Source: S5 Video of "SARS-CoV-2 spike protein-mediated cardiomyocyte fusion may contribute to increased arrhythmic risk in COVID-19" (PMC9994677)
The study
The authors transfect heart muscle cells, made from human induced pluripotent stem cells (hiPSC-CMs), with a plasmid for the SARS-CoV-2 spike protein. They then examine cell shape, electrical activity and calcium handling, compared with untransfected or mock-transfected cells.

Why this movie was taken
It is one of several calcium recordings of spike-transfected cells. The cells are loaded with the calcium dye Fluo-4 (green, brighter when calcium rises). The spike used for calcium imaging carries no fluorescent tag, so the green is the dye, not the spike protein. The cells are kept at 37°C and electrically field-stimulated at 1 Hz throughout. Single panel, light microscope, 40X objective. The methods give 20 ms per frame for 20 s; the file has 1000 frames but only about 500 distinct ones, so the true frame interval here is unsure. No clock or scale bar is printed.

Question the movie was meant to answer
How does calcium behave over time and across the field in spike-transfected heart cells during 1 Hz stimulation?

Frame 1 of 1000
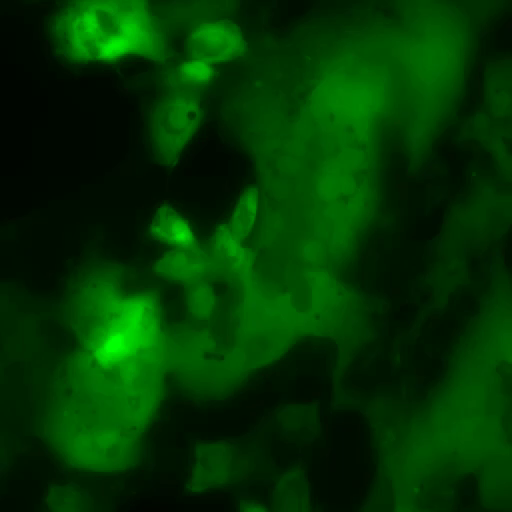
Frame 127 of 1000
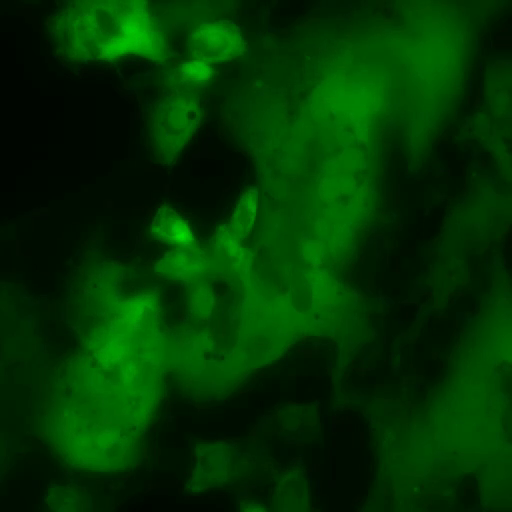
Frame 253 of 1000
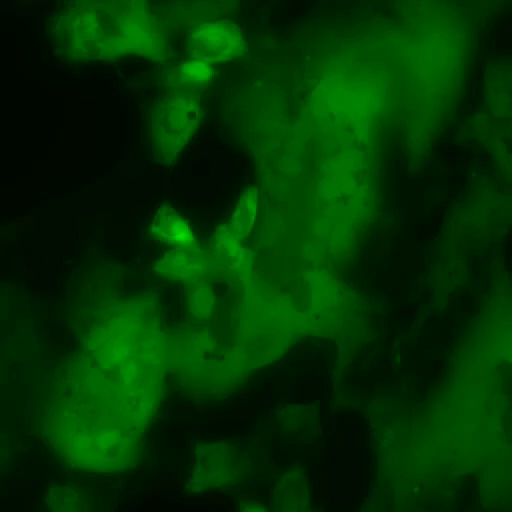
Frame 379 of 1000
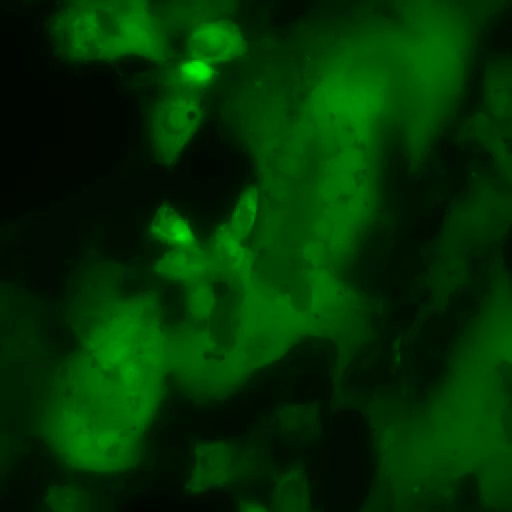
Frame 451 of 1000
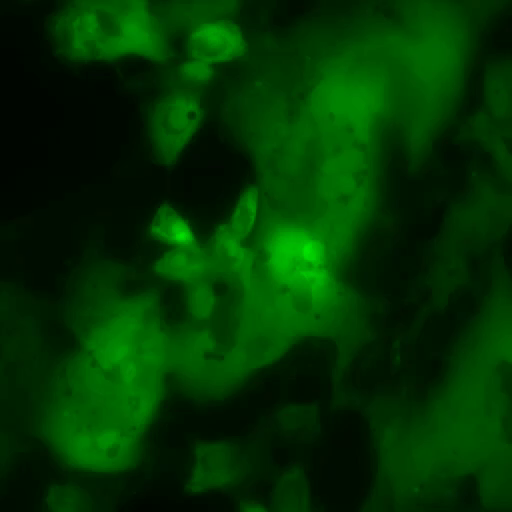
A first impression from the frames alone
The unit that makes the largest release shows no obvious paced transient before, during or after its wave. Seen: spindle and other small cells rise with each stimulus, but the wave front crosses several stimuli without a jump, and the cleared unit looks flat in frames 856-999 while its neighbours beat. Known: a captured myocyte should release almost everywhere at once. Inference: the unit has releasable calcium but may be depolarised, have inactivated sodium channels, have lost coupling between L-type channels and ryanodine receptors, or not be a myocyte. A response of a few percent cannot be excluded from these frames.

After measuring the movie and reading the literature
Fused heart cell barely answers its pacing
In one movie, the one fused heart-cell patch with a giant calcium wave is not fully silent to pacing: it rises by about 2-3% at 8 of 8 stimuli before the wave and about 1% after it, a small refinement of the authors' own statement that these cells can no longer be paced.

What cannot be tested comes first: this movie has no voltage, caffeine or staining, so the cause of poor pacing stays open. It holds one wave-making unit, with eight stimuli before its wave and three clean ones after.

The first reader saw the central fused-looking patch ignore the stimulus while small neighbours beat. By eye that is fair; by averaging it is partly right. Neighbours set the stimulus phase, and a video keyframe jump with the same period falls at another phase. Before its wave the unit rises at 8 of 8 stimuli, by about 2.6%, against roughly 4-10% in neighbours. Its steepest rise comes within a frame of the stimulus on 7 of 7 beats tested. Random times do not match it (p = 0.0002), and movement is at most 0.01 pixel. Light scattered from neighbours, fitted from the wave's own halo, predicts only a tenth of it; a beating cell directly above or below is not excluded.

Several results go the other way. Quiet sheets show 1.3%. One of four stimuli gave no inflection ahead of the wave front. After the wave the rise is positive at 3 of 3 stimuli, about 1.3%, yet not different from the sheet (p = 0.22). A neighbour-sized response there would have been seen. So "flat after" holds within a per cent or two; "none before" does not.

The weakness is not special to this unit: about 80% of tissue in this movie responds by under 3%, while the other four movies respond strongly, with display scaling unmatched. In S4, the other movie whose giant wave I followed, the wave unit is paced like its surroundings before, and slightly less after, with positive steps at 17 of 19 stimuli. In that 1 of 1 other unit a giant wave did not need pacing failure.

Seen: weak pacing across the field, a small locked rise in the unit, then a large release starting between stimuli, after which its baseline is 31% lower without matching fading elsewhere. Inferred: calcium was releasable but poorly triggered. Depolarisation, overload and channel uncoupling are untested.

The paper already reports this: the legend says the cells can no longer be paced, the text describes beating arrest, figures 4D and 5 quantify it, and figure 4C plots a giant wave with small regular bumps around it. Stimulus-unresponsive myocytes with calcium waves are known in injured rat hearts. What is left as new is one measurement: this "unpaced" unit is weakly paced.

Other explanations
1. Unit silent, signal is haze from beating neighbours (about 12%). For: quiet sheet and halo carry 1.3-1.8%; post-wave excess not significant. Against: predicted haze 0.2 of 2.06 grey, 59-grey neighbour release barely seen in the unit. A beating cell directly above or below the unit remains possible.
2. Cause: depolarised, calcium-overloaded or injured syncytium (about 40%, untested). For: baseline drops 31% after the wave; injured rat myocytes with waves ignore stimuli. Against: one slow wave in 20 s, not 131 per minute; spike cells that were patched had normal resting potential, though possibly selected.
3. Cause: L-type channel to ryanodine receptor uncoupling (about 25%, untested).
4. Cause: store or release-site depletion after the wave. Could explain only the post-wave reduction; the S4 unit is also smaller after its wave (20.5 to 15.4%).
5. Not a myocyte (about 10%): similar-looking S4 wave unit is paced; no marker in this movie.
6. Codec, motion, bleaching: excluded as main causes.

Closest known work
PMC9994677 (opened, source): reports the same thing, loss of pacing with tsunamis; what is left is the size of the residual response in the S5 unit. PMC9842683 (opened): saponin-injured rat heart myocytes make calcium waves and do not respond to electrical stimulation; same combination, but high-frequency waves in permeabilised rat cells, not one slow wave in a fused human cell. PMC8610601 (opened, passages only): spike-driven fusion of hiPSC-CMs; no calcium pacing data in the passages found.

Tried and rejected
Keyframe flicker: wrong phase. Motion: at most 0.01 px in the unit. Haze: predicts 0.2 of 2.06 grey. Wave started by a stimulus: begins about 11 distinct frames before one. Paced amplitude predicting wave arrival: weak, rho -0.16, blocks not independent. Wave unit uniquely unpaced: no, most of the field is weak. Giant wave requires pacing loss: no in 1 of 1 other unit followed, S4.

